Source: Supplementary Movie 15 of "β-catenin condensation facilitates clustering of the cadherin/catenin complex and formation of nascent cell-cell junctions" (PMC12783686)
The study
Β-catenin is a core part of the cadherin complex, which joins neighbouring cells. Its two ends are disordered. The authors test, with purified proteins and in cultured cells, whether these ends affect how the complex is organised, comparing wild-type β-catenin with versions mutated in one or both ends.

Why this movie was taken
It is the wild-type reference for movies of the mutants. MDCK (dog kidney epithelial) cells had their own β-catenin knocked out and were given back wild-type β-catenin fused to the red fluorescent protein mScarlet. Cells were seeded sparsely as single cells on collagen-coated glass, left about 2 h to attach and spread, then filmed live on a spinning-disc confocal. Single panel; the only signal is mScarlet-β-catenin, in the Fire colour table (dark blue and purple low, orange to yellow and white high). The clock is hours:minutes:seconds, with zero set at initial contact; it runs to 01:06:00 over 23 frames, about 3 min apart. Scale bar 10 µm.

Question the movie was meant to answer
Where is β-catenin, and how do its distribution and the shape of the cell edges change, if at all, after two cells meet?

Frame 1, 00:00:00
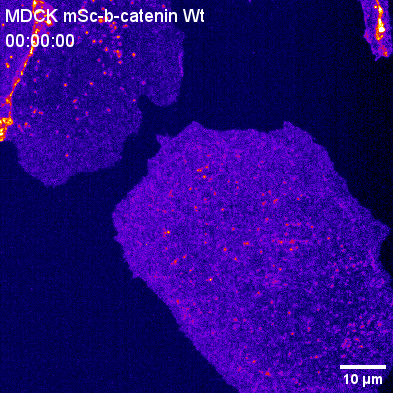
Β-catenin links two parts of the cell–cell adhesion machinery: it binds the cytoplasmic tail of E-cadherin and, through α-catenin, couples it to actin. When cadherins on neighbouring MDCK cells bind each other, complexes normally accumulate at the contact and actin reorganises there, turning a brief touch between lamellipodia into a stable junction. Since these cells lack their own β-catenin, the mScarlet fusion is the working copy, and the movie asks where wild-type protein goes as two edges meet and how those edges reshape.

The large, well-spread cell has not yet joined the lobed cell: β-catenin is diffuse through its thin lamella, with scattered puncta that are probably endocytic or secretory vesicles carrying cadherin complexes, and its visible free edge shows no enrichment. The lobed neighbour facing it looks similar on its near side, but its opposite side already shares a bright, β-catenin-rich junction with a third cell, so the fusion protein can concentrate at contacts here. That makes the even free edges informative: in these two cells enrichment goes with contact, although free membranes can carry β-catenin clusters in other cell types. Although the clock marks initial contact, a gap of about 4 µm still separates the two facing edges in this plane, so no touch between them is visible yet.

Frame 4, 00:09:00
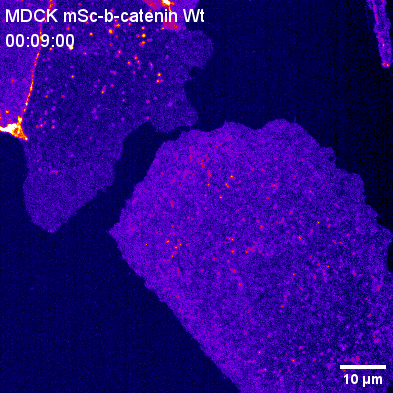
The lobed cell is closing the gap by Arp2/3-type lamellipodial protrusion, probably, while the two cells have not yet built a junction. One lobe extends about 10 µm along the flank of the large cell in 9 min, fastest between 3 and 6 min. A second reaches the large cell's shoulder, where the space narrows from about 4 µm to less than 1 µm. The edge between these lobes lags, leaving a bay. The large cell mostly remodels its margin, smoothing some corners and sending out short, transient spikes.

β-catenin stays diffuse at the closest approach. A sliver of bare substrate still separates most of the two edges there, so the lack of enrichment probably means that cadherins have hardly engaged yet rather than that recruitment is slow.

At the lobed cell's older junction, the β-catenin-rich end moves about 3 µm toward the lobed cell's interior and tapers into a dense wedge, while the line leading to it straightens. Actomyosin tension pulling on the junction's end could do this, though neighbour migration would also shift it.

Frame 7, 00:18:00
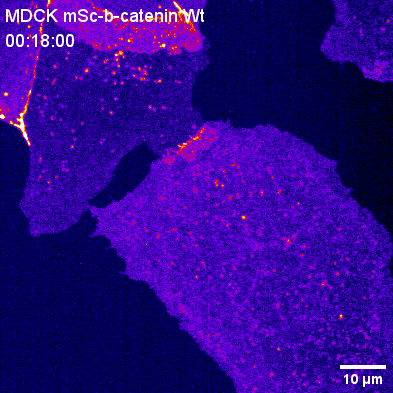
The two cells have now begun building a junction. The edges first visibly meet at the large cell's shoulder at 12 min, and a small β-catenin patch is already there, so the first gathering follows touch within about 3 min. By 18 min it forms a ragged line about 7-8 µm long inside a contact zone of roughly 14 µm. Cadherins are probably binding in trans here and clustering with their catenins. A weaker band a few micrometres wide on the large cell's side probably marks overlapping lamellae, whose stacked signals would add to any true recruitment.

Beside the new contact, the lobed cell's notched free edge has become a smooth concave arc, consistent with tension anchored at the junction, though protrusion could also have filled the notch. Farther down, the large cell extends a spiky corner to the lower lobe, nearly closing off the bay, without visible enrichment yet.

Another neighbour ("the bright cell") spreads a lamella over or under the lobed cell from the side away from the new contact; the two stacked layers probably make most of its brightness. At the older junction, the wedge moves fully into view and narrows into a thin, branched line, as the third cell's edge pulls back.

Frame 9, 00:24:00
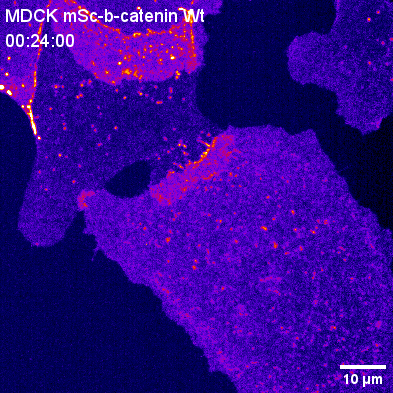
The cells are extending their new junction and gaining a second one. The first contact zone lengthens from about 15 to 22 µm, and the band beside it widens to roughly 6 µm by 21 min with a sharp rear edge. This supports overlap: the lobed cell's lamella has probably advanced over or under the large cell. At 21-24 min the band is about a quarter to a third brighter than the two lamellae should give when simply stacked, and by 24 min it is speckled, so β-catenin is probably also being recruited there.

The bright β-catenin line shifts about 4 µm toward the large cell, mostly by 21 min, leaving puncta and short perpendicular strands about where it lay before. Cadherin clusters may hold the membranes together there while the large cell's edge pulls back; endocytic vesicles could also explain the puncta.

The large cell's corner now meets the lower lobe, where β-catenin enriches within 3 min of a thin bridge. The bay becomes an enclosed, smooth-edged gap, consistent with tension between two anchors.

At the older junction, the third cell's edge retracts, leaving a straighter, narrower β-catenin line that still adheres.

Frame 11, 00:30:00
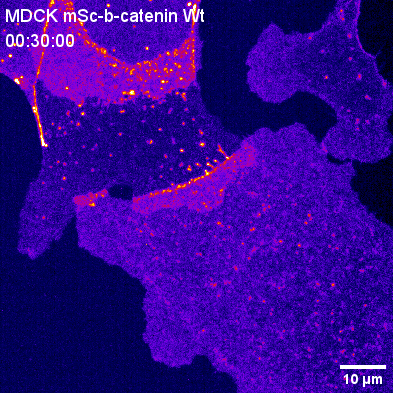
The two cells are maturing their contact from scattered clusters into a continuous junction. The ragged β-catenin line becomes one smooth arc about 25 µm long by 30 min, while the overlap band behind it loses most of its speckle and falls to about the brightness of two stacked lamellae; clusters may be merging into the line, though vesicles leaving would also fit. The line moves a further 1-2 µm toward the large cell along most of its length and over 4 µm at the shoulder end, leaving short strands and puncta on the lobed cell's side, which supports edge retraction against tethered membrane. Straightening suggests actomyosin tension along the junction, but actin is not visible.

The enclosed gap shrinks from about 10 to 5 µm wide as both contacts lengthen toward it, like a closing zipper.

A fourth cell crosses a gap of several micrometres after 27 min and touches the large cell's far shoulder by 30 min. A few faint β-catenin spots already mark the touch, as expected if recruitment has only just begun. Meanwhile the large cell pushes a lamellipodium roughly 10 µm from its free flank, mostly after 27 min, so junction building has not stopped its protrusion elsewhere.

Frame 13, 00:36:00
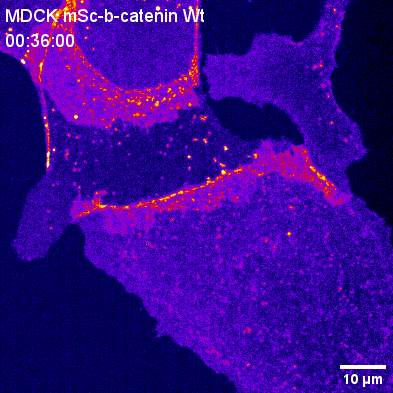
The lobed and large cells complete their zipper: by 33 min the enclosed gap closes, and by 36 min β-catenin runs in a nearly continuous line about 40 µm long. A strand near the old gap probably marks leftover tethered membrane. Cadherins meeting from both sides likely sealed the space, perhaps aided by protrusion. The line shifts another 1-2 µm toward the large cell, with puncta still trailing it.

The fourth cell builds its own junction quickly. The faint touch becomes a speckled overlap band about 10 µm long within 3 min, brighter than its two layers would give by stacking alone, then condenses partly into a bright line. By 36 min the two overlap bands meet across the large cell's shoulder.

The large cell's free-flank lamellipodium pulls back about 4-5 µm by 33 min, leaving a straighter edge that still lies ahead of its starting position in places, so the protrusion was only partly transient. Another lobe of the fourth cell extends about 10 µm toward the bright cell, without visible enrichment.

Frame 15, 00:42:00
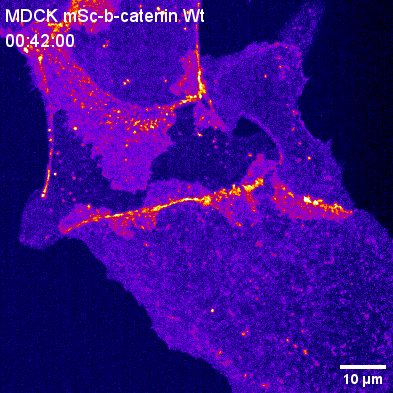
The lobed and large cells are consolidating their junction while their neighbours close in to form one cluster. Their β-catenin line brightens and flattens as its shoulder end swings about a further 4 µm toward the large cell, consistent with continued recruitment and contractile straightening. The overlap band on the large cell's side breaks into patches, while a new band appears on the lobed cell's side by 42 min; the large cell now probably sends a lamella back across the junction, so protrusion there runs both ways. The two junctions at the shoulder separate again, so their meeting at 36 min was transient.

The fourth cell's lobe comes within about 2 µm of the bright cell's edge at 39 min and meets it by 42 min. That edge already carried a β-catenin-rich junction with the lobed cell, so the bright corner is not all new; what follows the touch is further brightening and speckled overlap on both sides. The gap between the fourth cell and the lobed cell shrinks mainly after 39 min, leaving only a faint β-catenin rim along its edge.

Nearby, the bright cell's overlap splits its behaviour: one part condenses into a line toward the new corner, while another advances steadily, about 14 µm, across the lobed cell.

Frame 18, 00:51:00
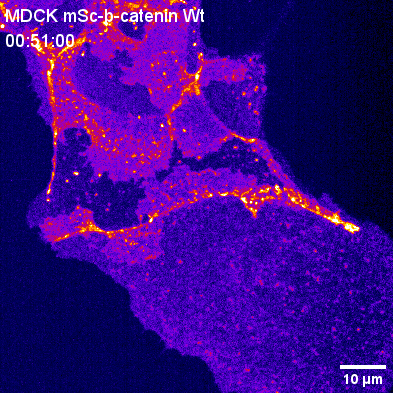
The neighbours now seal their cluster while each junction keeps remodelling. By 45 min the fourth and lobed cells close their last gap, and β-catenin, only a faint rim before, already marks part of the new contact as a line, which strengthens by 51 min. The fourth cell meanwhile withdraws its free flank by over 10 µm and narrows to a strip beside that contact, leaving a thin trailing fibre, yet sends a lamella across the lobed cell. Its overlap with the large cell narrows into a bright line, and dense β-catenin builds up at that junction's free end between 48 and 51 min. By then β-catenin runs almost unbroken along the large cell's border with both neighbours, rejoining the two shoulder junctions.

The lobed–large line bows into an S and becomes more beaded as overlap bands spread a few micrometres on both sides, so its earlier flattening was temporary. Protrusion probably competes with line tension here. At the shoulder, ragged β-catenin condenses into a triangular mesh, perhaps clusters pulled together by actomyosin.

The bright cell's advancing front retreats by 45 min, then partly recovers; its contact with the fourth cell lengthens and turns.

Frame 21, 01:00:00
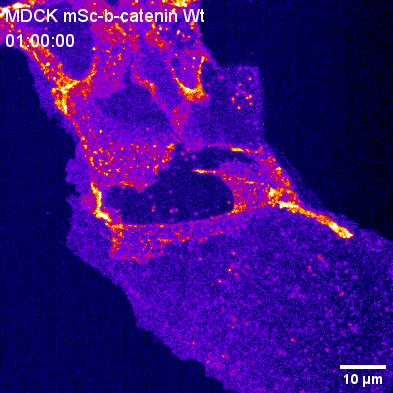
The large and bright cells now close around the lobed cell, and β-catenin becomes concentrated at the junction's ends. The lobed cell's exposed corner withdraws roughly 10 µm. Beside it, the end of the lobed-large junction compacts by 54 min into a dense β-catenin segment, which has stretched and turned upward by 57 min. The neighbours' ruffling margins nearly meet outside this segment by 60 min. Actomyosin tension could both pull in the corner and crowd cadherin clusters together.

The middle of the junction becomes a thin, smooth, dimmer line, while the shoulder mesh folds into a thick bright bar. Redistribution toward the ends would explain this, as would local turnover.

Lamellae from the bright and large cells meet over the lobed cell by 57 min, then part by 60 min, leaving a short β-catenin-rich strand. Puncta brighten within the bright cell's overlap, suggesting clustering.

The older junction shortens toward a bright upper node, while the fourth-bright contact condenses into a cup but fades into a broader band below it.

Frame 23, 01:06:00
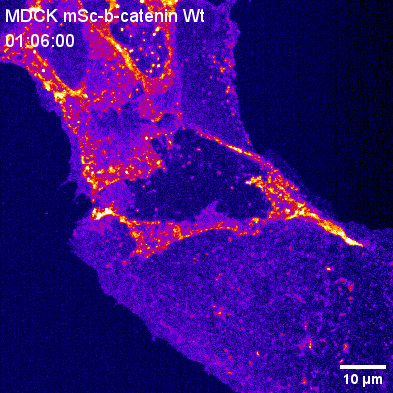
The cells are still remodelling junctions an hour after contact: overlaps draw back into denser β-catenin lines while new lamellae probe elsewhere. The lobed–fourth junction straightens into a continuous line nearly 20 µm long, consistent with tension. The shoulder overlap withdraws about 7 µm from the lobed cell, its prong collapsing into a speckled mesh, so contraction probably gathers clusters there.

On the large cell's side, much of the overlap band narrows after 63 min into a brighter, beaded strip. The dim middle I noted was therefore temporary. A lamella with no β-catenin clusters, probably the large cell's, spreads roughly 7 µm over or under the lobed cell, and a small protrusion crosses nearby. The dense end segment shortens, and the bright cell's margin beside it retracts into spikes, reopening the notch.

The cup at the fourth–bright contact fades to a weak rim by 63 min, but a larger β-catenin-rich U stands there by 66 min. It could outline another neighbour pressing in between the two, so its owners are uncertain. The fourth cell meanwhile spreads over 10 µm along the bright cell. Thus wild-type β-catenin stays contact-enriched while the junctions remain plastic.

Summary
Β-catenin links E-cadherin's tail to actin through α-catenin, so the mScarlet signal shows where cadherin complexes probably gather as cells join. At 0 min the two facing edges lay about 4 µm apart and carried diffuse β-catenin with no enrichment; by 9 min the lobed cell had extended to within 1 µm of the large cell. The edges visibly met at about 12 min, when β-catenin first gathered, and it formed a ragged line by 18 min. From 24 to 36 min a second contact formed, the gap between the two contacts zipped shut, and β-catenin became a nearly continuous line about 40 µm long beside overlapping lamellae. A fourth cell joined from 30 min, and the cluster sealed its last gap by 45 min. The junctions did not settle. Lamellae spread across neighbours and withdrew, lines bowed, meshes condensed, and β-catenin became dense at some junction ends by 51 to 66 min. Lamellipodial protrusion probably makes the contacts, and actomyosin tension probably gathers and straightens them; neither was labelled.

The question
Wild-type β-catenin moves from a diffuse and punctate distribution to strong enrichment at contacts, while the large cell's free flank stays unenriched (0, 18 and 36 min). It first forms clusters and a ragged line, then a longer continuous line with speckled overlap bands, and later dense ends and meshes (51, 66 min). The lobed cell's notched edge becomes a smooth arc by 18 min and the shared border a long, gentle curve by 36 min, but it later bows and becomes irregular. The movie answers location clearly and edge shape partly: other neighbours also pull and spread, and the clock's zero precedes the first visible touch of this pair by 9 to 12 min. It cannot show what the disordered ends do without the mutant movies.

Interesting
First, dense β-catenin collects at junction ends beside free margins, notably the large–fourth end at 51 and 66 min. The same happens in the paper's other wild-type movie, and cadherin build-up at contact edges is known in other work (PMC3722483), so it is probably a general feature. Similar dense ends also appear in a C-terminal mutant that fails to form a straight junction, so they do not by themselves mark a normal junction. They could be force-bearing anchors where cadherin clusters crowd together. I am confident of the enrichment, but not of the cause; membrane folding could add signal. Label myosin and membrane, cut the ends by laser, and inhibit ROCK.

Second, overlap bands speckle, narrow into lines and reform on either side. At 21 to 24 min the first band is about a quarter to a third brighter than two stacked lamellae should be, but by 30 min it matches simple stacking while the line beside it has become continuous. Junctions may mature by repeated lamellar overlap and cluster collection into the line. I am moderately sure, because the estimate assumes a linear display and equal thickness. Mix cells carrying differently coloured β-catenin and photoconvert clusters to follow their fate.

Third, new contacts enrich fast: the lobed–large contact shows β-catenin in the same frame as its first visible touch, and the second contact and the fourth cell's junction with the large cell become clearly enriched within about 3 min. No lag is seen for the first contact, although it joins cells that already have, or may have, other neighbours. Recruitment may therefore draw on complexes already at the membrane. I am unsure, because frames 3 min apart cannot separate touch from enrichment. Image every few seconds with a membrane marker, and compare single cells with cells already joined and with the mutants.

